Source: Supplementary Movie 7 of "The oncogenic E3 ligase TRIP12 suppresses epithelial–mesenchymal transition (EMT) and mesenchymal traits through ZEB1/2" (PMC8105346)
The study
The authors lower or raise TRIP12 in MCF10A, a non-cancer human breast epithelial line, and test what this does to cell adhesion genes, cell shape and movement.

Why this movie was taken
It is one of a set of wound-healing assays comparing control and TRIP12-depleted cells, each with an empty vector (LHCX-vector) or added TRIP12 (LHCX-TRIP12). By file order and legend, this one is control shRNA plus added TRIP12; no label in the frames confirms the condition. A cell layer in serum-free medium with additives was scratched vertically with a 10 µl pipette tip and filmed at 10X. There is no fluorescent marker. Coloured lines, circles and numbers are an overlay: paths of fifteen single cells, marked frame by frame in ImageJ (MTrackJ), one colour per cell. Single panel; one image every 0.5 h until wound closure; no clock printed. Scale bar 100 µm.

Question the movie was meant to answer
How do individual cells move after the scratch, along what paths, how fast, and together or singly, when extra TRIP12 is expressed?

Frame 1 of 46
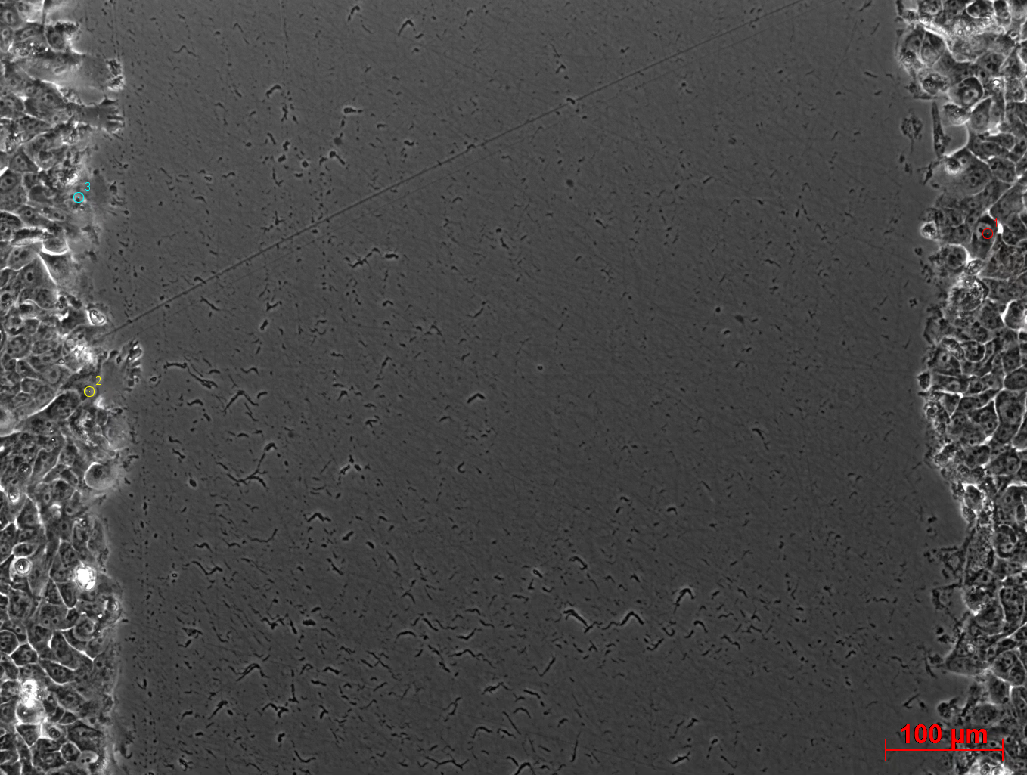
MCF10A breast epithelial cells normally hold together as a sheet through E-cadherin junctions coupled to actin, and each cell's neighbours restrain its movement. The scratch removes neighbours from one side. In epithelia generally, cells at such a free edge polarize through Rac and PI3K signalling, push out actin-driven lamellipodia, grip the substrate through integrins and pull on the cells behind. TRIP12, a ubiquitin ligase that marks proteins for degradation among other roles, could shift the balance between adhesion and motility. The tracks will test whether cells with presumably added TRIP12 advance as a cohesive sheet or singly; the frame itself cannot confirm the condition.

The sheet is newly wounded and has hardly begun to close. Two fronts face each other across roughly 650–700 µm of cell-free substrate, which carries only dark fragments, probably remnants of scraped cells or matrix. Behind the edges, cells remain packed and polygonal with phase-bright borders, consistent with intact contacts. Some cells on the left front, including the one beside cell 2, already spread thin, broad lamellae into the gap, while much of the right front is still compact, with rounded margins. Three tracked cells are marked, all close to an edge but none yet with a path, so speed and direction cannot be judged.

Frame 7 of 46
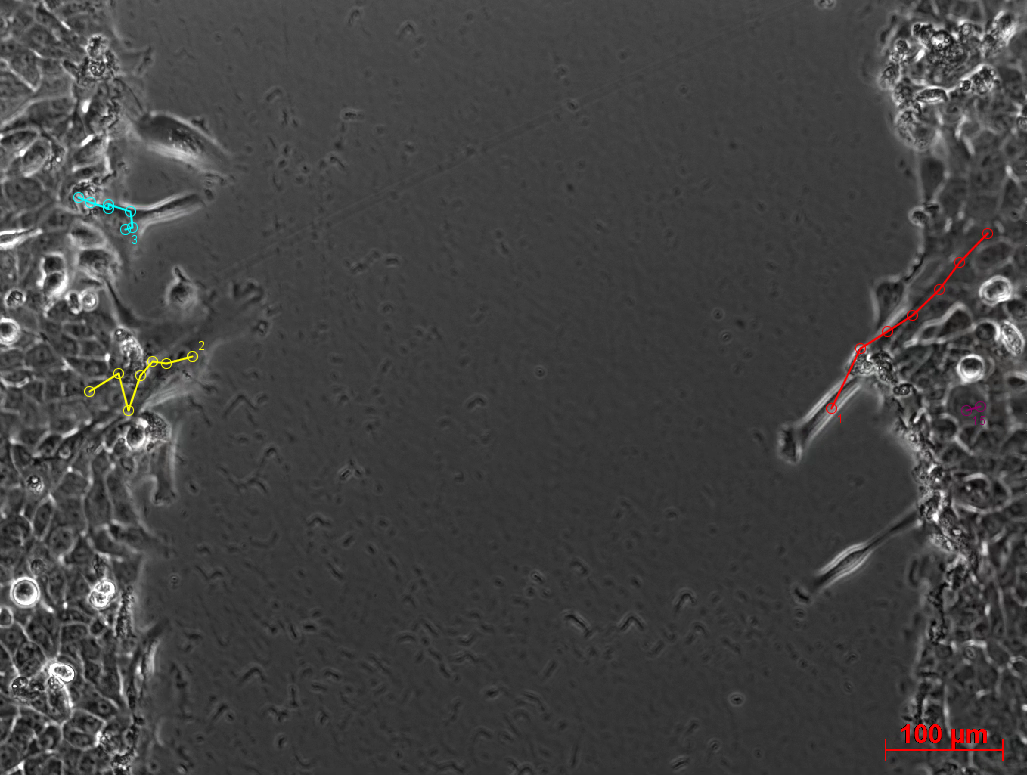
Over about 3 h, a few cells have polarized and pushed out ahead of an otherwise slow sheet. The right front, compact at first, produced the fastest of them: cell 1 began behind the edge, travelled obliquely through its neighbours at roughly 60 µm/h, then covered about 55 µm in the last half hour as it emerged. That jump suggests neighbour contacts had been limiting it, or that its stretched rear let go. It is now a long spindle with a spread tip, its rear still close to the edge cells.

Cell 2 zigzags before advancing behind a broad lamella; cell 3 advances about 50 µm and then stalls. Below cell 1, a protrusion extends, retracts and is followed by another, as expected when adhesions fail to hold. Most of the edge has gained 25 µm or less and stays packed, so junctions probably persist there. Early movement is thus uneven and partly single-cell, but without the control this cannot be attributed to TRIP12.

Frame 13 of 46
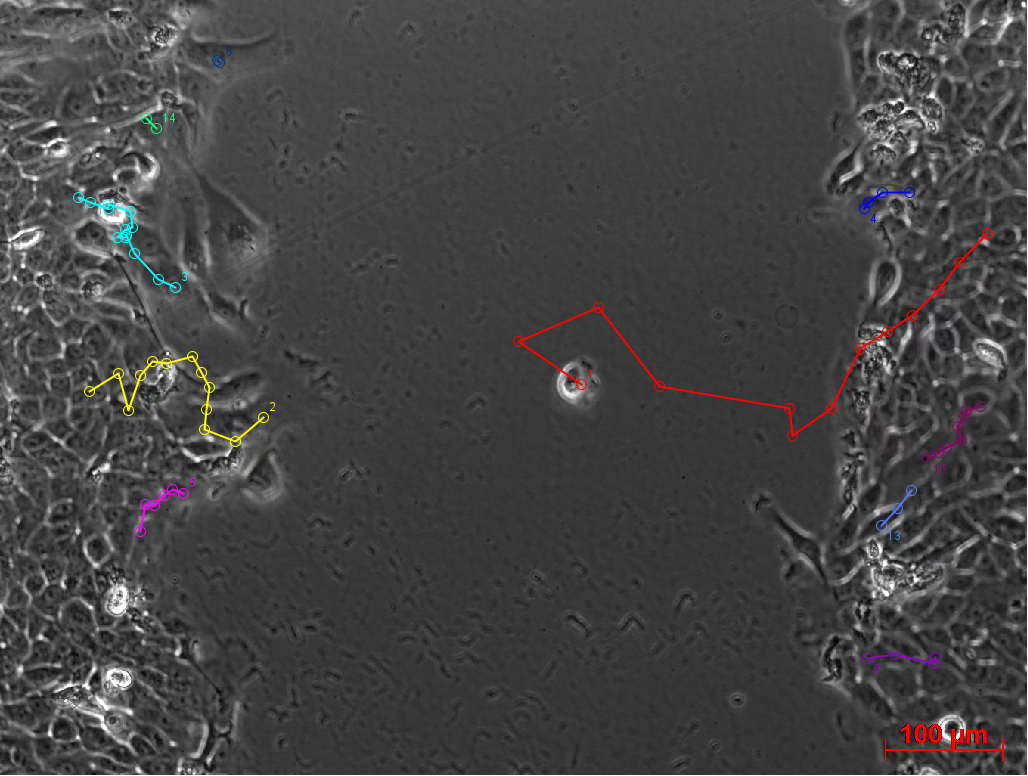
Cell 1 has broken away from the epithelium, and its motion shows how strongly attachment had held it back. While joined to the edge it slowed and turned. Once free, it compacted and covered about 335 µm of path in 2 h, roughly 170 µm/h, against about 60 µm/h inside the sheet. That supports contact restraint. Its body is compact and phase-bright, but a thin, fan-shaped ruffling lamella leads it. The fan faces its outward travel, then swings round the body to face the right front by the end of its mid-gap reversal. The cell is therefore crawling and repolarizing, not drifting; its front is active but not yet stable in direction.

The spindle cell below it also detached, then rounded and rejoined the right front, so leaving the sheet is reversible. Cell 2 lost its broad lamella, moved along the edge, then pushed outward again; cell 3 resumed after its stall. Thin tethers still link some left-front cells to the sheet. Both fronts now advance more broadly, by roughly 30–70 µm, and tracked cells behind the right edge also move gapward. Most closure is therefore still collective, with single-cell escape as the exception.

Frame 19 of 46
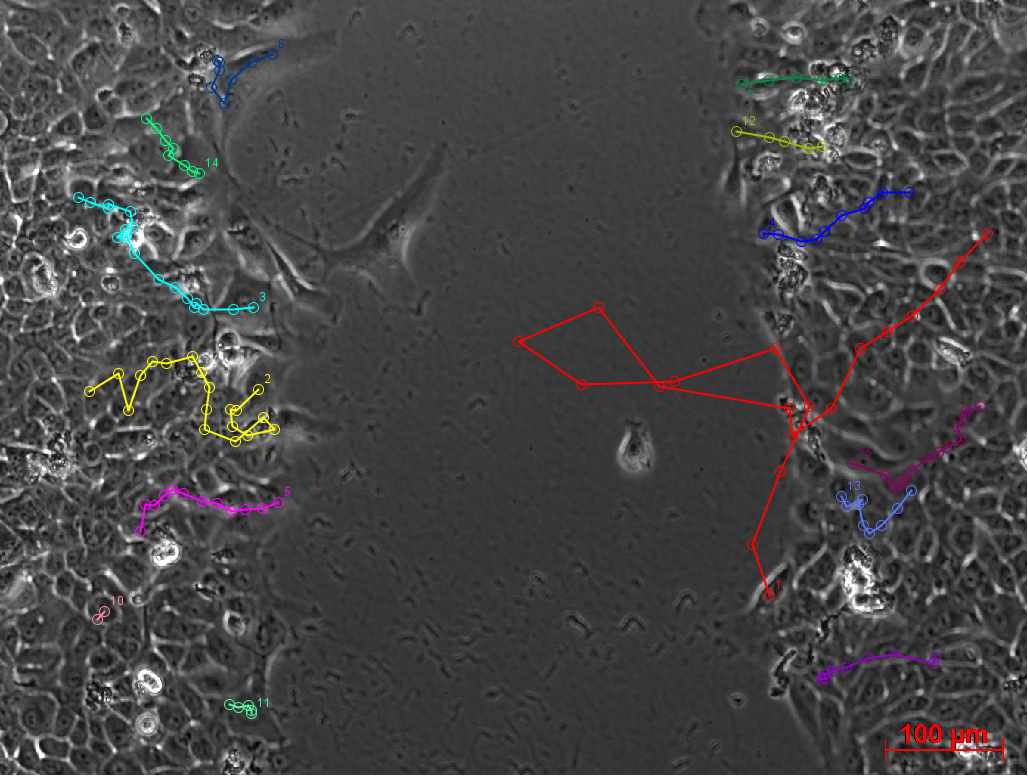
Closure has become mainly collective. Cells 3, 4, 5 and 12 and the topmost tracked cell on the right front move gapward at about 20–40 µm/h on fairly persistent paths. Cells behind the right edge follow, while the sheet stays packed, so junctions probably still transmit pull and direction. Lagging stretches of the left front have caught up, and the gap between the main fronts has narrowed to roughly 400 µm.

Cell 1 supports reversible escape: it returned to the right front, slid along it, briefly left again and ended beside it, elongated. It covered about 395 µm in 3 h, far faster than the sheet but with little commitment to the wound. The spindle below it let go and rounded up in mid-gap. Cell 2, by contrast, looped at the left edge with almost no net gain.

On the left, one cell has stretched far ahead behind a fan-shaped lamella, still tethered by a thin tail. Strong traction with slow rear release probably explains that shape.

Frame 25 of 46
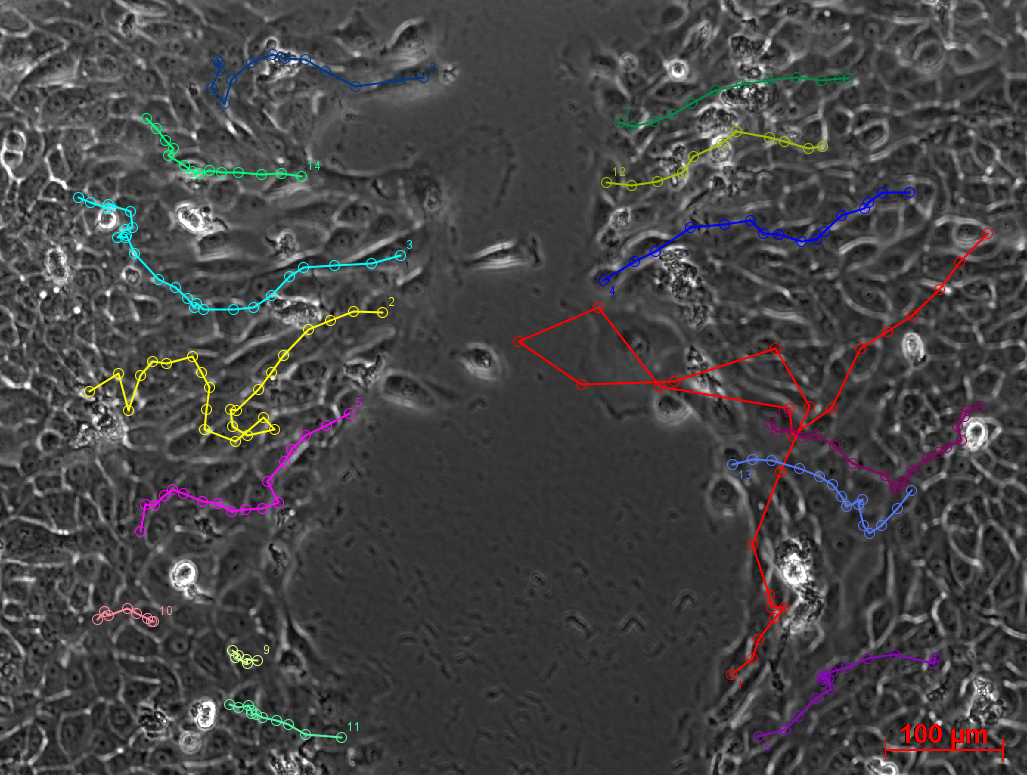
Closure has sped up but become uneven, as most tracked cells settle into persistent, gapward movement. Cells 2, 3, 4, 8 and 12 advance at about 40–50 µm/h on nearly parallel paths. Cell 2's earlier looping was therefore a pause in polarity, not an inability to migrate. Behind the advancing left front, cells stretch toward the wound yet stay in contact, consistent with leaders pulling followers through junctions.

The upper and middle fronts are now roughly 150 µm apart, while the lower gap remains near 375 µm. There cells 9 and 10 creep, and right-edge cells lie parallel to the margin, perhaps because tension along the edge resists protrusion. Cell 1 slides along this margin at about sheet speed, so its fast, free phase was transient.

The tethered left-front cell has crossed the gap and spread beside the right front. It already covered about 105 µm/h while its tail was still drawn out behind it, and roughly 150 µm/h in the half hour when the tail came free. Slow rear release thus limited it only in part; settling on one direction behind a single fan-shaped lamella was probably what set it moving. Other loose cells also cross, so single-cell escape continues beside collective closure.

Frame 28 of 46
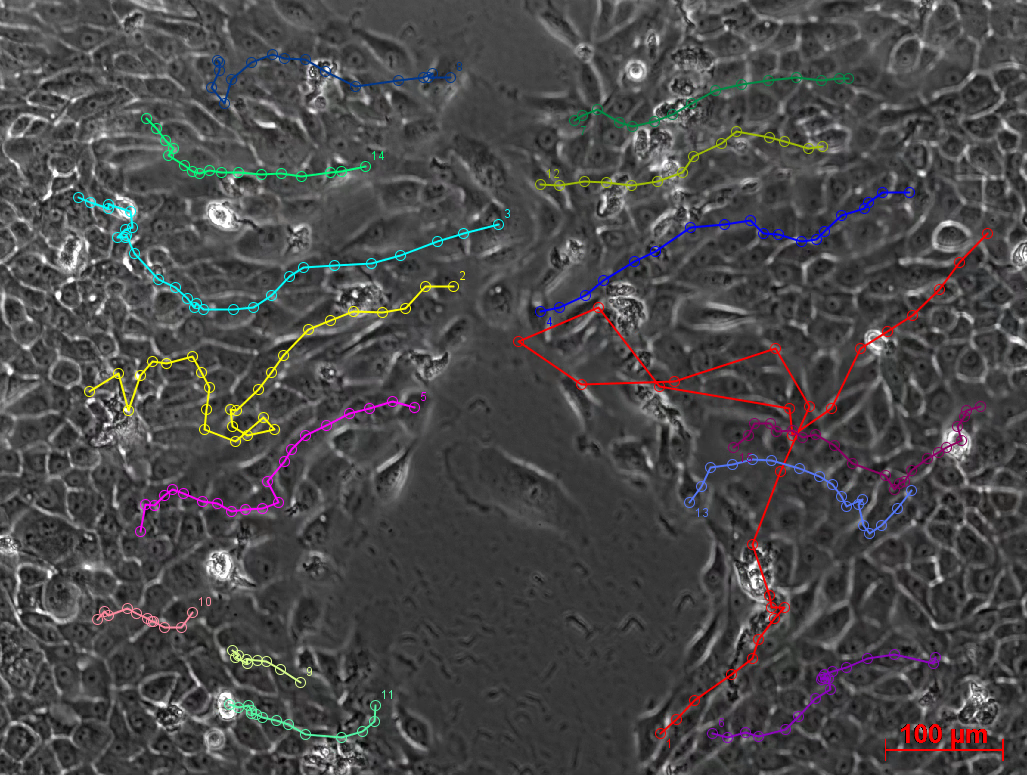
The two fronts have met across the middle of the wound, leaving a narrow upper opening and a larger lower one. Cell 3 led at nearly 60 µm/h, and cell 2 at about 45; cells 4 and 12 came from the other side at about 40, taking shorter steps as contact neared. That could be early contact inhibition of locomotion, but the cells may simply have run out of space. A loose cell lies between the fronts where they join, so scattered cells are probably being taken back into the sheet.

Sluggish regions now join in. Cells 9, 10 and 14 move faster than before, and the lower gap has narrowed to roughly 220–280 µm, so their earlier creeping was a delay. Cells 7 and 8, beside the still-open upper gap, have slowed.

Escape continues without commitment to either side. The flat cell that had crossed from the left front did not settle at the right one: it put out a huge lamella toward the lower gap, trailed a long tail from the join until that let go, and now lies separate there, after about 150 µm in 1.5 h. Contact with the opposite front evidently did not capture it. Cell 1 meanwhile advances obliquely at about 50 µm/h with the margin.

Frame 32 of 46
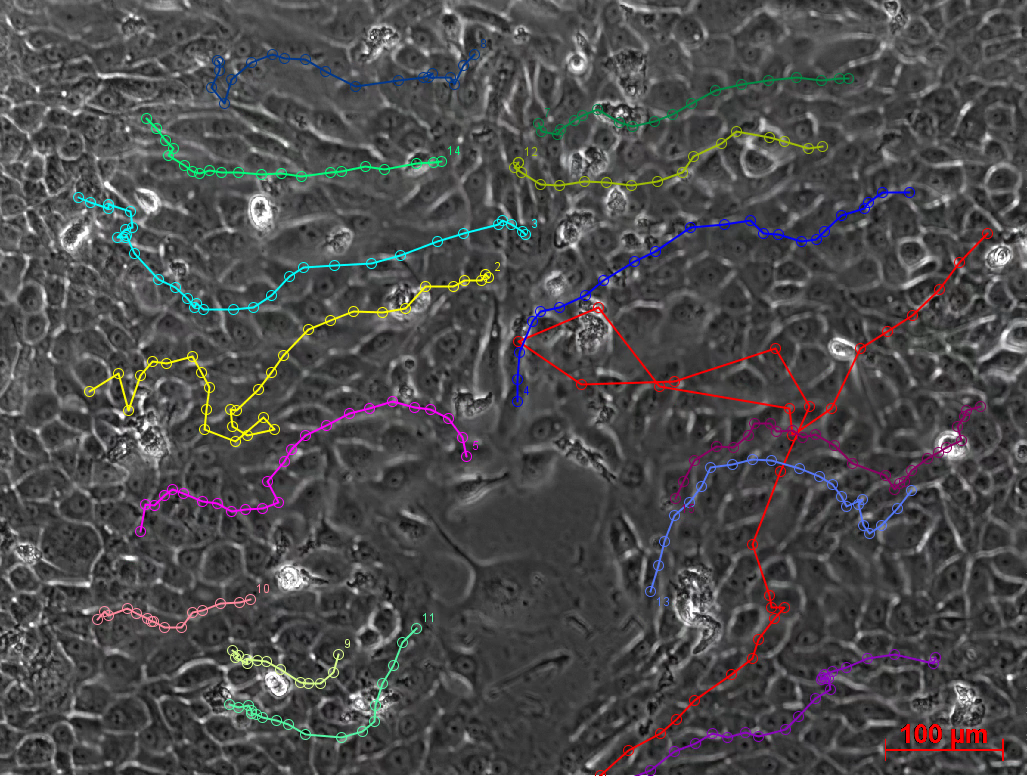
Contact is now slowing cells at the seam, while those beside the remaining gap steer toward it. The upper opening has closed, and spindle cells lie along the join. Cells 2, 3 and 12 have slowed to roughly 13–17 µm/h.

Cell 4, by contrast, slowed briefly on meeting the opposite front, then turned almost 90° and followed the seam toward the open space at about 40 µm/h. That favours contact inhibition of locomotion with repolarization toward free substrate over simple exhaustion, although neighbours could also be pulling it. Cells 5, 13 and 11 curve toward the gap from different sides at about 34–43 µm/h, so direction depends on local free space rather than one fixed axis.

Cell 14, behind the join, still moves at about 33 µm/h, so the rear of the sheet has not stopped. The lower gap has narrowed to roughly 120–150 µm. The broad loose cell crossed it to the left margin, then spread back over its lower part, so a single cell is probably helping to cover the wound floor. Cell 1 has left the field with the advancing margin.

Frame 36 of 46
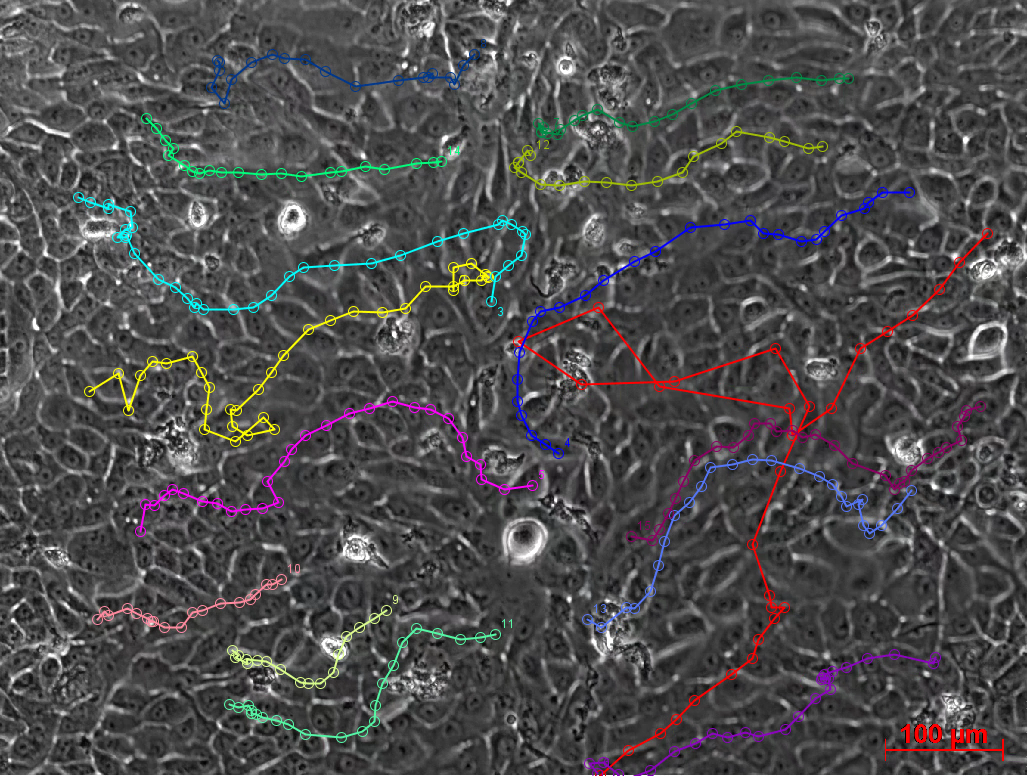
The sheet closes its last opening mainly by spreading into it. The hole, still over 100 µm wide after the first half hour, is largely covered by thin, flattened cell margins within about another hour. Tracked cell bodies advanced only about 30–36 µm/h, so lamellae probably sealed it ahead of them; the broad loose cell lay across the lower part. A small, poorly defined flat patch remains, either bare or thinly covered.

Cells 4, 5, 11 and 13 converge on it from different sides; cell 11 turns sharply inward, then slows as space runs out. Cells 9 and 10 keep following, so the sheet behind still feeds in.

At the seam, cell 3 doubles back and runs along it toward the former opening at roughly 35 µm/h, while cell 2 loops without net gain. Contact thus redirects cells as well as slowing them.

The broad cell at the closure site, most likely the wanderer that crossed the gap, pulls in its margins and within about an hour is a large, smooth, phase-bright sphere. It may be entering mitosis, or losing its grip as neighbours crowd in; no division is visible yet.

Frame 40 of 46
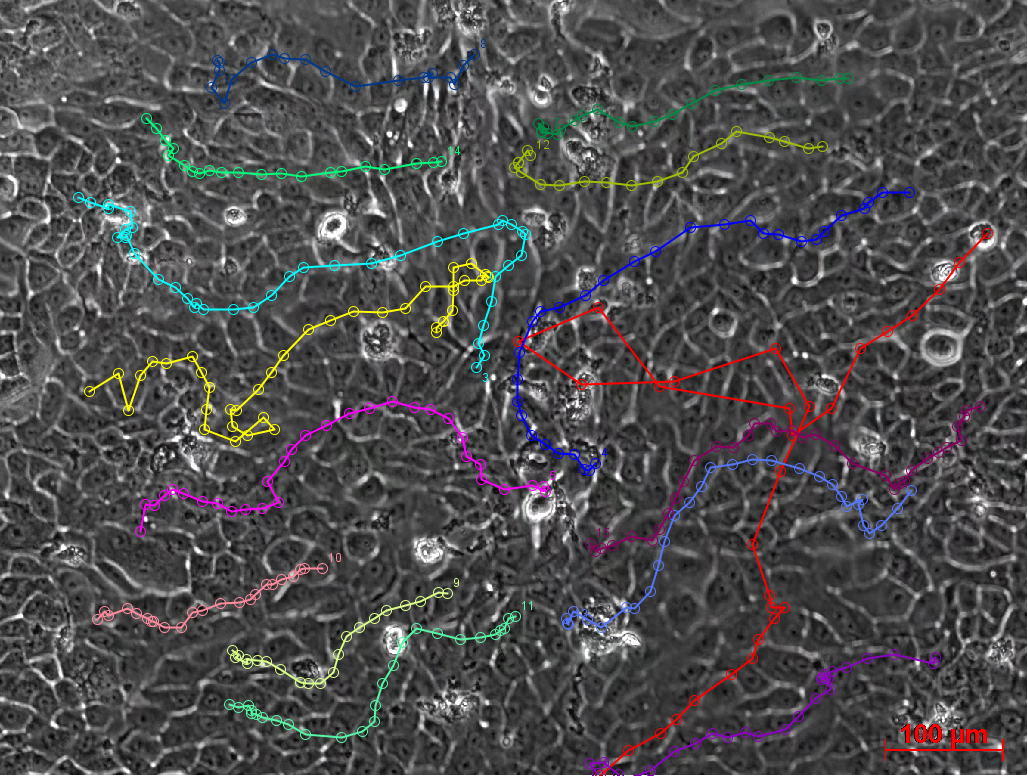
The wound has closed, and with free space gone the cells stop advancing and begin settling into a joined sheet. Cell borders now cross the last flat patch. Cells 4, 5 and 11, which had converged on it, slow to about 20 µm/h or less, and cell 13 dithers with little net gain. This fits contact inhibition of locomotion and crowding.

Behind them, cells 9 and 10 still creep forward at about 28 and 20 µm/h, so the sheet's rear relaxes later than its front. Cells 2 and 3 run side by side along the seam, then brake: cell 2 from about 30 to under 10 µm/h, cell 3 from about 40 to 20. Thin cells fan out around cell 3's end, possibly marking a point of tension. The paths of 8, 12 and 14 gain no points, so tracking has probably ended.

The rounded cell stays round for two hours and looks smaller, without daughters. Other cells that rounded in this sheet had flattened again within about an hour, so an ordinary mitosis is now unlikely. A thin process runs from it at the end, so it is probably still attached; a stalled division, or failure to keep a foothold among crowding neighbours, fits better than death.

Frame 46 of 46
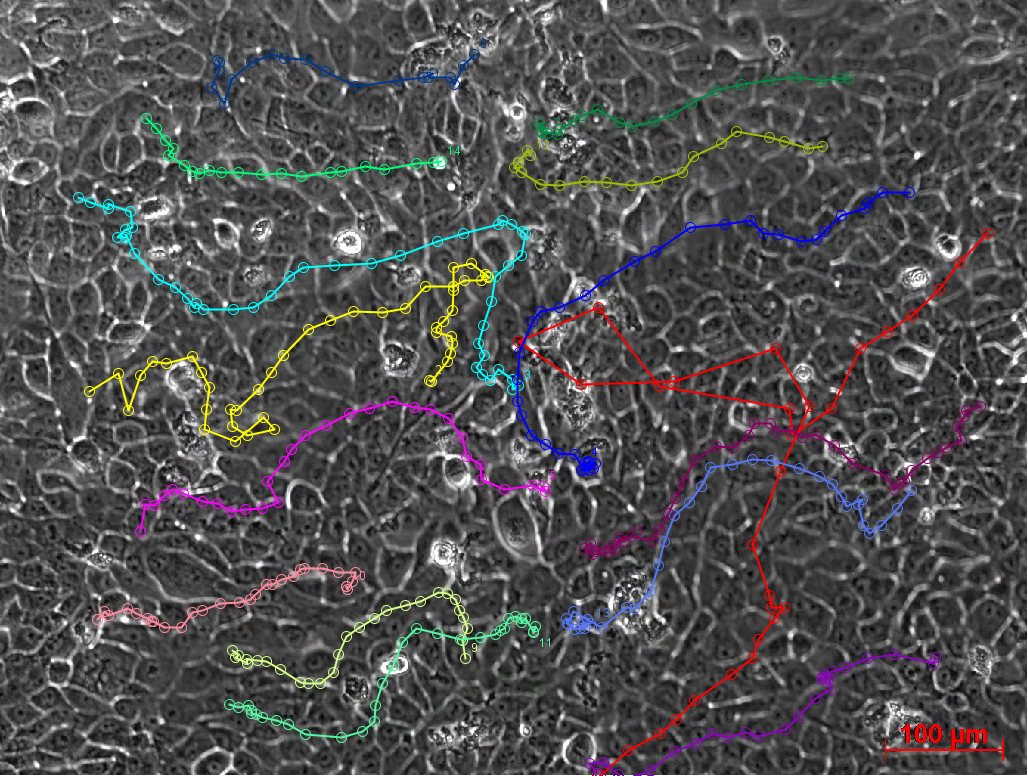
The healed epithelium is now rearranging locally, with no common heading left. Cells 4, 5 and 13 only jitter in place, as expected when neighbours on every side restrain protrusion. Cells 9 and 10 still cover about 20 and 15 µm/h, but both turn off their wound-directed paths, 10 partly doubling back; motility thus outlasts direction. Cells 2 and 3 wander at about 15–20 µm/h near the seam. Spindle cells along the upper join look less aligned and the sheet more cobblestone-like, so tension there has probably eased.

An untracked cell in the sheet behind the left front divides: a joined pair of daughters appears half an hour into this interval and has flattened in by the next image. The large round cell at the closure site behaves differently. It stays round for another half hour, about 2.5 h in all, then widens over roughly 1.5 h into a large single oval within the layer. It is therefore viable and has respread without visible daughters; transient loss of adhesion or an aborted mitosis could explain it.

Over about 22.5 h, closure was mostly collective, with reversible single-cell escapes. Whether extra TRIP12 shaped that balance needs the vector control.

